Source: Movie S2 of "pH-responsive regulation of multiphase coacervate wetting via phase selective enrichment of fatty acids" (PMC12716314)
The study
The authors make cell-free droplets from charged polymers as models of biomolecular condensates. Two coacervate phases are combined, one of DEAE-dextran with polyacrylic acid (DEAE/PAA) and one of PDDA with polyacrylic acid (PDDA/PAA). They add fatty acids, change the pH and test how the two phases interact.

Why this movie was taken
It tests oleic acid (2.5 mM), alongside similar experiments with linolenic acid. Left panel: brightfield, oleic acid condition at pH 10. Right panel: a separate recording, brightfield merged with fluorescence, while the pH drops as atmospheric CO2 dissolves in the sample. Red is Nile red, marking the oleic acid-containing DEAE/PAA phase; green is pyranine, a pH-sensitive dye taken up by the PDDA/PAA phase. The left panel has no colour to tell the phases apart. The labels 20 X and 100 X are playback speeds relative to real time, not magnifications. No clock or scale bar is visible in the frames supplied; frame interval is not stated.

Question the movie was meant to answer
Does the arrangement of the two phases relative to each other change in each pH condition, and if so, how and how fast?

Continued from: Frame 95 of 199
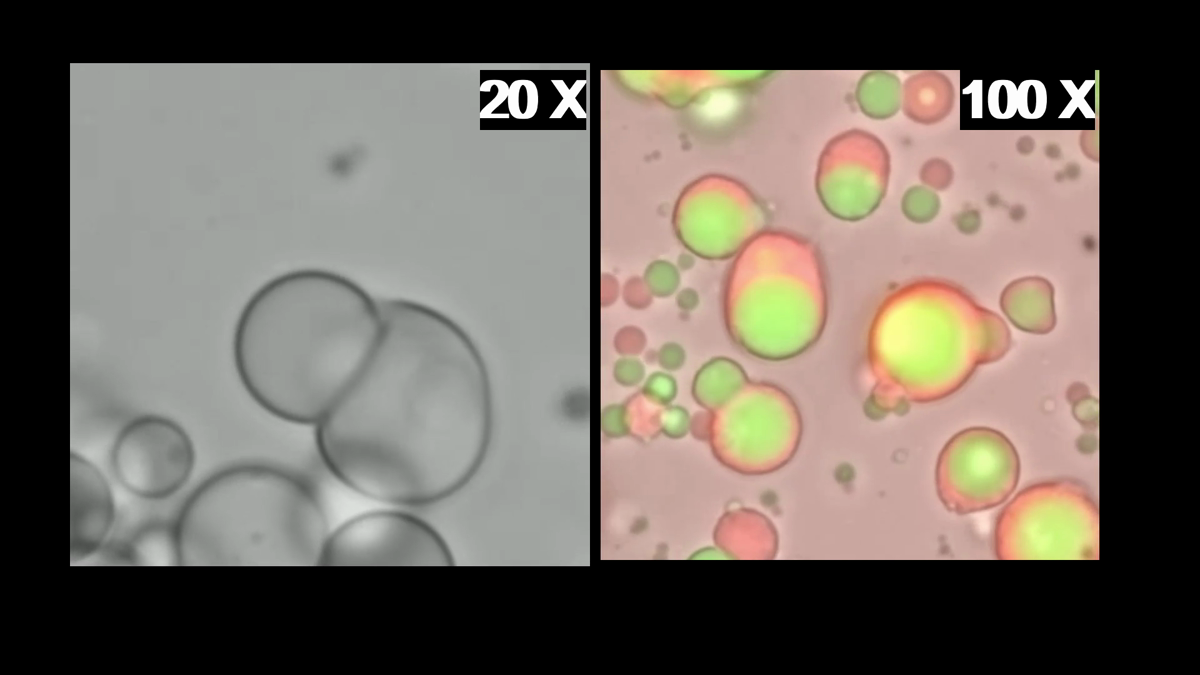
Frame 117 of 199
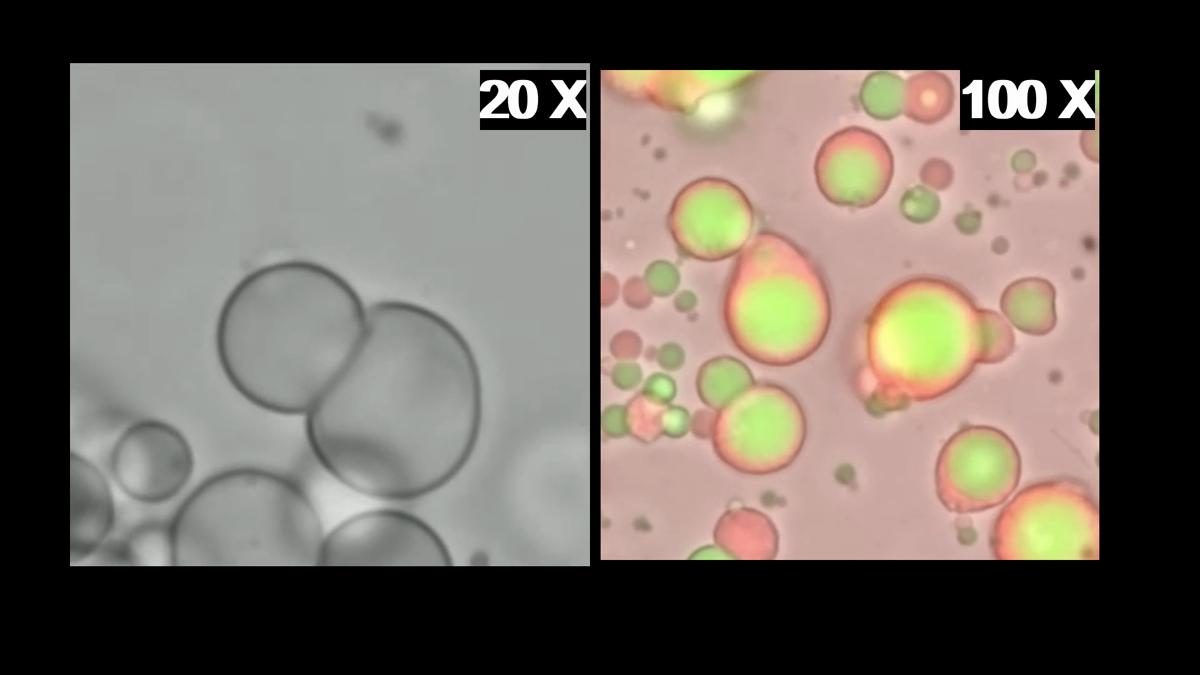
Engulfment nears completion in several drops of the acidifying sample. The detached upper pair shortens from a two-toned capsule to a nearly round drop as Nile red-marked DEAE/PAA thins from a cap to a rim around the pyranine-marked core. The upper chain pair also loses most of its crescent. DEAE/PAA is probably spreading over PDDA/PAA, although a core shifting above or below it could look similar in projection.

The largest chain pair becomes a teardrop: PDDA/PAA rounds out its broad end while the DEAE/PAA cap tapers toward the neighbouring drop. Capillarity alone should blunt that tip, so adhesion there probably holds it. The central drop's bud persists, and many small contacts stay narrow, so the arrangement is still not uniform.

At pH 10, the notches keep closing in and the shared face shortens by a little over a tenth as both lobes round. The retraction is not yet slowing: the face shrinks at least as fast as in the previous interval, so partial wetting has not reached its resting shape. The phases remain joined.

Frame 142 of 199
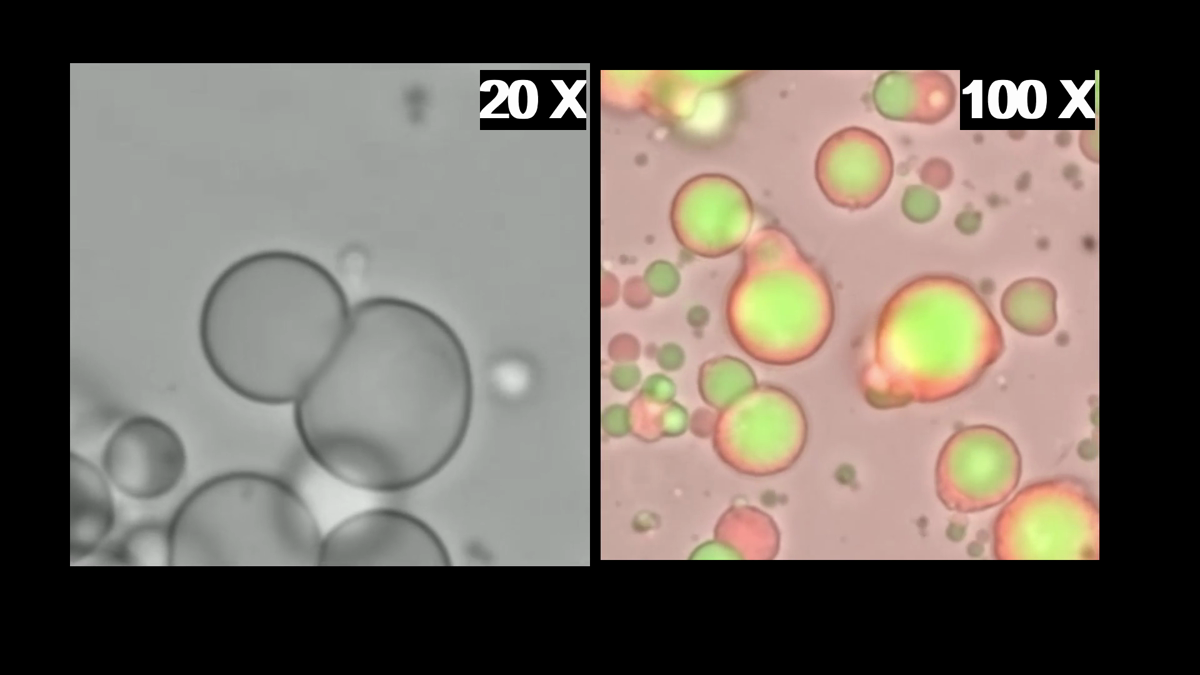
In the acidifying sample, one delayed contact gives way abruptly while another closes gradually. The largest central drop keeps its bud for about half the interval, then takes it in within a frame or two, leaving a blunt point edged with Nile red-marked DEAE/PAA. Such waiting followed by rapid merging fits a thin film or other contact barrier that suddenly fails, rather than slow flow alone. By contrast, a pair near the field's edge fills in its waist steadily across the interval and ends as a two-toned capsule, as expected for wetting paced by falling tension or viscous flow.

The largest chain drop rounds up, but its tapered cap narrows into a distinct lobe holding a small pyranine-marked core. The earlier adhesion explanation for that tip was therefore incomplete: this PDDA/PAA inclusion may also help hold it out. Other mostly engulfed drops keep their DEAE/PAA rims, while several small contacts remain narrow.

At pH 10, the shared face shortens by a little under a tenth as the displaced lobe rounds, and the retraction is now clearly slowing. The phases stay joined, still drifting toward weaker contact.

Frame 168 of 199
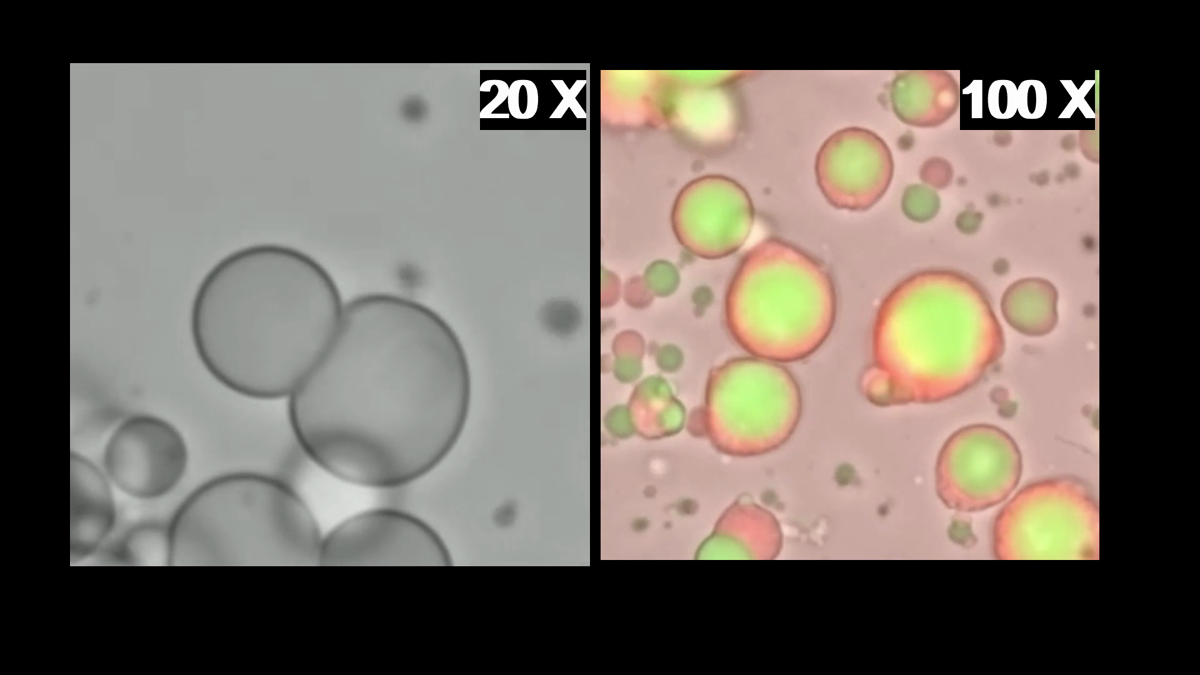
Coalescence between like phases now simplifies the engulfed drops in the acidifying sample. Early on, the smaller, mostly pyranine-marked drop in the lower chain pair merges with its larger neighbour, passing through a two-lobed stage to one PDDA/PAA core inside a Nile red-marked DEAE/PAA rim. Later, the largest chain drop abruptly takes in its inclusion-bearing lobe. The small core probably joined the main one, which fits the idea that it helped hold the lobe out. Sudden mergers after long waits again suggest that a separating film ruptures. The new rounded drop and its chain neighbour touch without fusing, so matching outer phases are not enough.

The central drop's flank cluster shrinks late, and the recently joined edge pair rounds up as PDDA/PAA sinks deeper into DEAE/PAA. Several small contacts stay narrow.

At pH 10, the two lobes stay joined across nearly the same face; any further dewetting is very slow, consistent with approach to partial wetting.

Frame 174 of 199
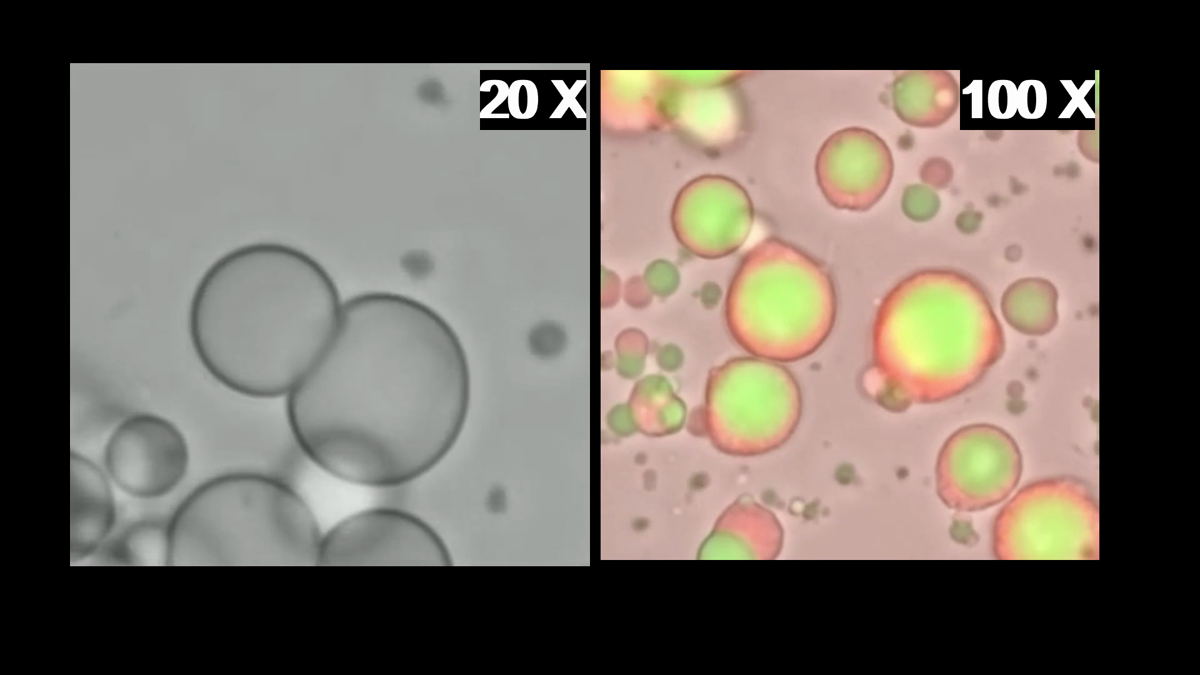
Both samples mostly hold their arrangement over this short interval, with the remaining change confined to small acidified drops. The largest central drop keeps its pyranine-marked PDDA/PAA core inside a Nile red-marked DEAE/PAA rim. On its flank, the merged-looking bud changes at the very end into a paler DEAE/PAA-like lobe beside a darker, pyranine-tinged one. Part of the bud may have joined the large rim, leaving a remnant, or its small drops may simply have turned; one frame cannot decide. The rounded chain drops still touch without fusing, and other small pairs stay only partly wetted, so engulfment is not yet universal.

At pH 10, the joined lobes keep the same notches and shared face, supporting a near-stationary partial-wetting state. Small drops drift nearby, one moving slightly away from the larger lobe without attaching. It is out of focus, so it probably sits at another height, and this does not test adhesion.

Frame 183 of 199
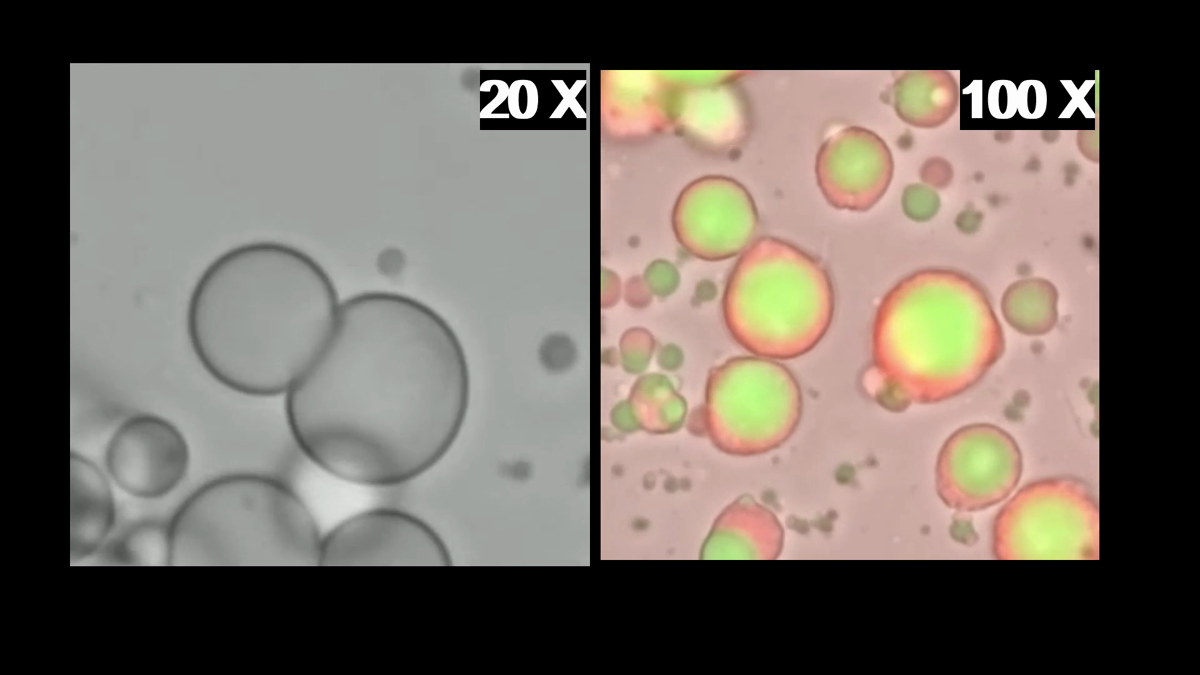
Small acidified drops are still being taken in one at a time. A pale drop wedged between the upper chain drop and its largest neighbour persists for most of the interval, then vanishes as the upper drop becomes slightly broader and meets that neighbour directly. It probably fused with the upper drop, although its blurred outline leaves its phases uncertain. Its long wait and sudden loss again fit a contact barrier that fails. A small snowman pair near the field's edge behaves differently: its waist fills in bit by bit until it is a capsule, with Nile red-marked DEAE/PAA extending around pyranine-marked PDDA/PAA, so wetting between unlike phases can proceed gradually even this late. The large engulfed drops keep their rims. The central drop's two-lobed bud persists, so a momentary turn no longer explains its appearance well.

At pH 10 the joined lobes keep their arrangement, supporting a near-stationary partial-wetting state. They come into focus at different heights and briefly appear to overlap, so their shared face is probably tilted and its projected shape is an imperfect guide to contact area.

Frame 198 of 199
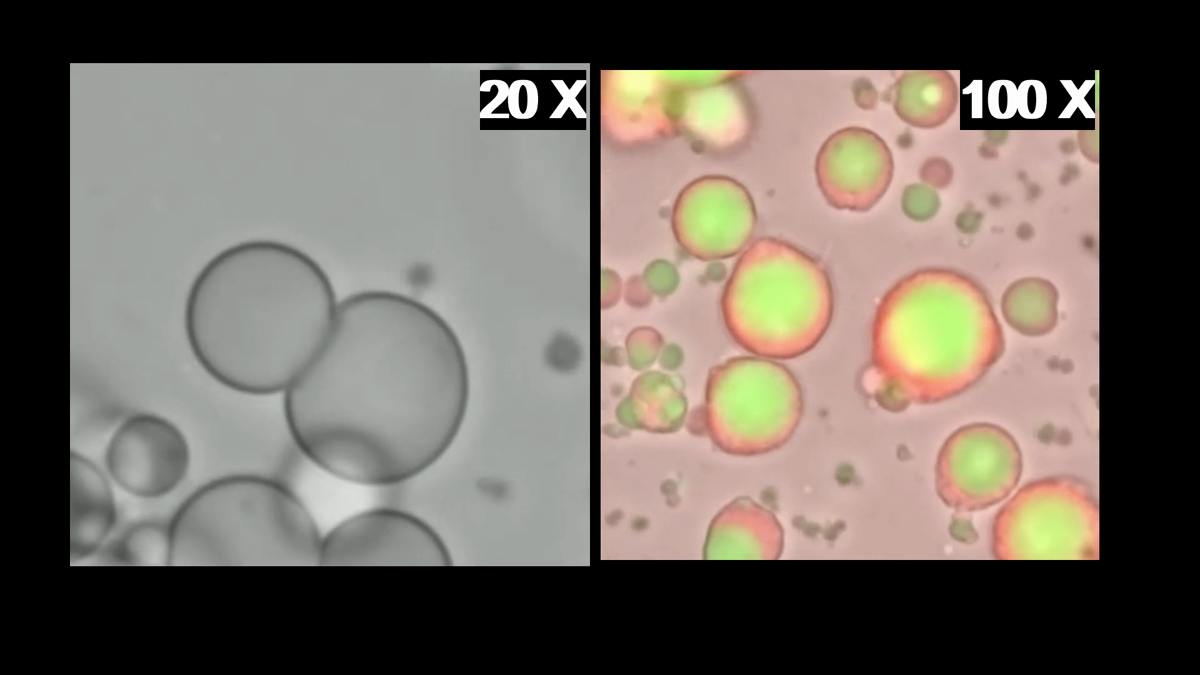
Most drops now hold their arrangement. In the acidifying sample, the large drops keep pyranine-marked PDDA/PAA cores inside Nile red-marked DEAE/PAA rims, and the recently closed small pair compacts from a capsule towards an oval. One DEAE/PAA and PDDA/PAA pair still touches narrowly, so engulfment dominates among large drops but is not universal. A pale body overlapping the rim of one engulfed drop comes into focus as a small two-toned doublet, slides past it and drifts beside a neighbour without altering either drop's outline. It was probably passing at another height or loosely adhering, a reminder that apparent contact need not mean wetting.

At pH 10 the two lobes keep the same notches and nearly the same shared face, consistent with stable partial wetting. Nearby, a tiny doublet tumbles through several orientations, apparently staying joined, though its phases are unknown.

The movie thus ends with side-by-side lobes at pH 10 and mainly DEAE/PAA-coated cores after acidification. This fits pH-shifted interfacial tensions, but cannot separate oleate protonation from DEAE recharging.

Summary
DEAE/PAA and PDDA/PAA are immiscible liquids, and their arrangement is set by the tensions between the two phases and between each phase and the dilute solution. At pH 10, a nested drop unwrapped. A bare patch opened by frame 24, and the drop looked like two joined lobes by about frame 76. The face they share kept shrinking, by roughly a quarter between frames 76 and 142, then only slowly. The lobes were still joined at frame 198.

In the acidifying sample, mostly round neighbours with narrow contacts became DEAE/PAA-coated PDDA/PAA cores. The first pairs compacted by frame 24, the lower chain pair filled in its waist by about frame 42, upper chain pairs became capsules at about frames 65–85, and most large drops looked engulfed by frames 117–142. Like phases then fused, leaving simpler core-and-rim drops by frame 168. Some small pairs stayed narrowly joined.

Acidification probably lowers the tension between the phases by protonating oleate, recharging DEAE, or both. Wetting between unlike phases was mostly gradual once begun, whereas mergers of small drops into already coated ones were sudden, so contact barriers probably matter most for the second kind.

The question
Partly answered. The arrangement changes in opposite directions: from nested to side-by-side at pH 10 (frames 1, 52, 76, 198), and from side-by-side to engulfed during acidification (frames 1, 76, 142, 198). The acid response is clear in many drops. The pH 10 response rests on one unlabelled large drop, filmed on addition of oleic acid according to the movie legend. The paper's other movies agree on direction: with linolenic acid at pH 9.3, a labelled PDDA/PAA core leaves its DEAE/PAA shell, and with oleic acid, drops wetted at pH 9 come apart after base is added.

On speed, most pH 10 change is over by about frame 142, while acid engulfment of the whole field continues beyond it. Taking the playback labels at face value, each acid frame covers five times more real time, so pH 10 unwrapping finishes sooner, though CO2 entry may limit the other. The ratio is uncertain: in the linolenic acid movie, the on-screen clocks do not match the ratio of its playback labels. Absolute times, pH at each transition and oleic acid's specific role cannot be determined. Pyranine does not supply the pH, because its useful range ends near pH 9 (PMC9032885) and its signal is close to the top of the display range.

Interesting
1. Small drops resting on coated ones wait for very different times, then merge within a few frames (about frames 129, 145, 157, 182), while pairs of unlike phases close gradually over tens of frames. A thin film, perhaps stabilised by oleate, may have to rupture before the sudden mergers. The two patterns are clear; the cause is moderately likely at best. Test: measure waiting times at fixed pH with varied oleic acid or salt, and image contacts by interference microscopy.

2. Engulfed drops touch without fusing although their outer phases match (frames 168–198). Surface charge or an oleic acid-rich skin could stabilise them, or they may sit at different heights. Moderately sure they meet; unsure why they stay apart. Test: confocal z-stacks, zeta potential, and pushing drops together with optical tweezers.

3. A small acidified drop keeps a dent, and the central drop a corner, from frame 142 to 198, although simple liquids should round up. The rim may be viscoelastic or pinned to glass, or hidden neighbours may hold it. Low confidence. Test: FRAP, micropipette aspiration, passivated glass and re-alkalinisation.

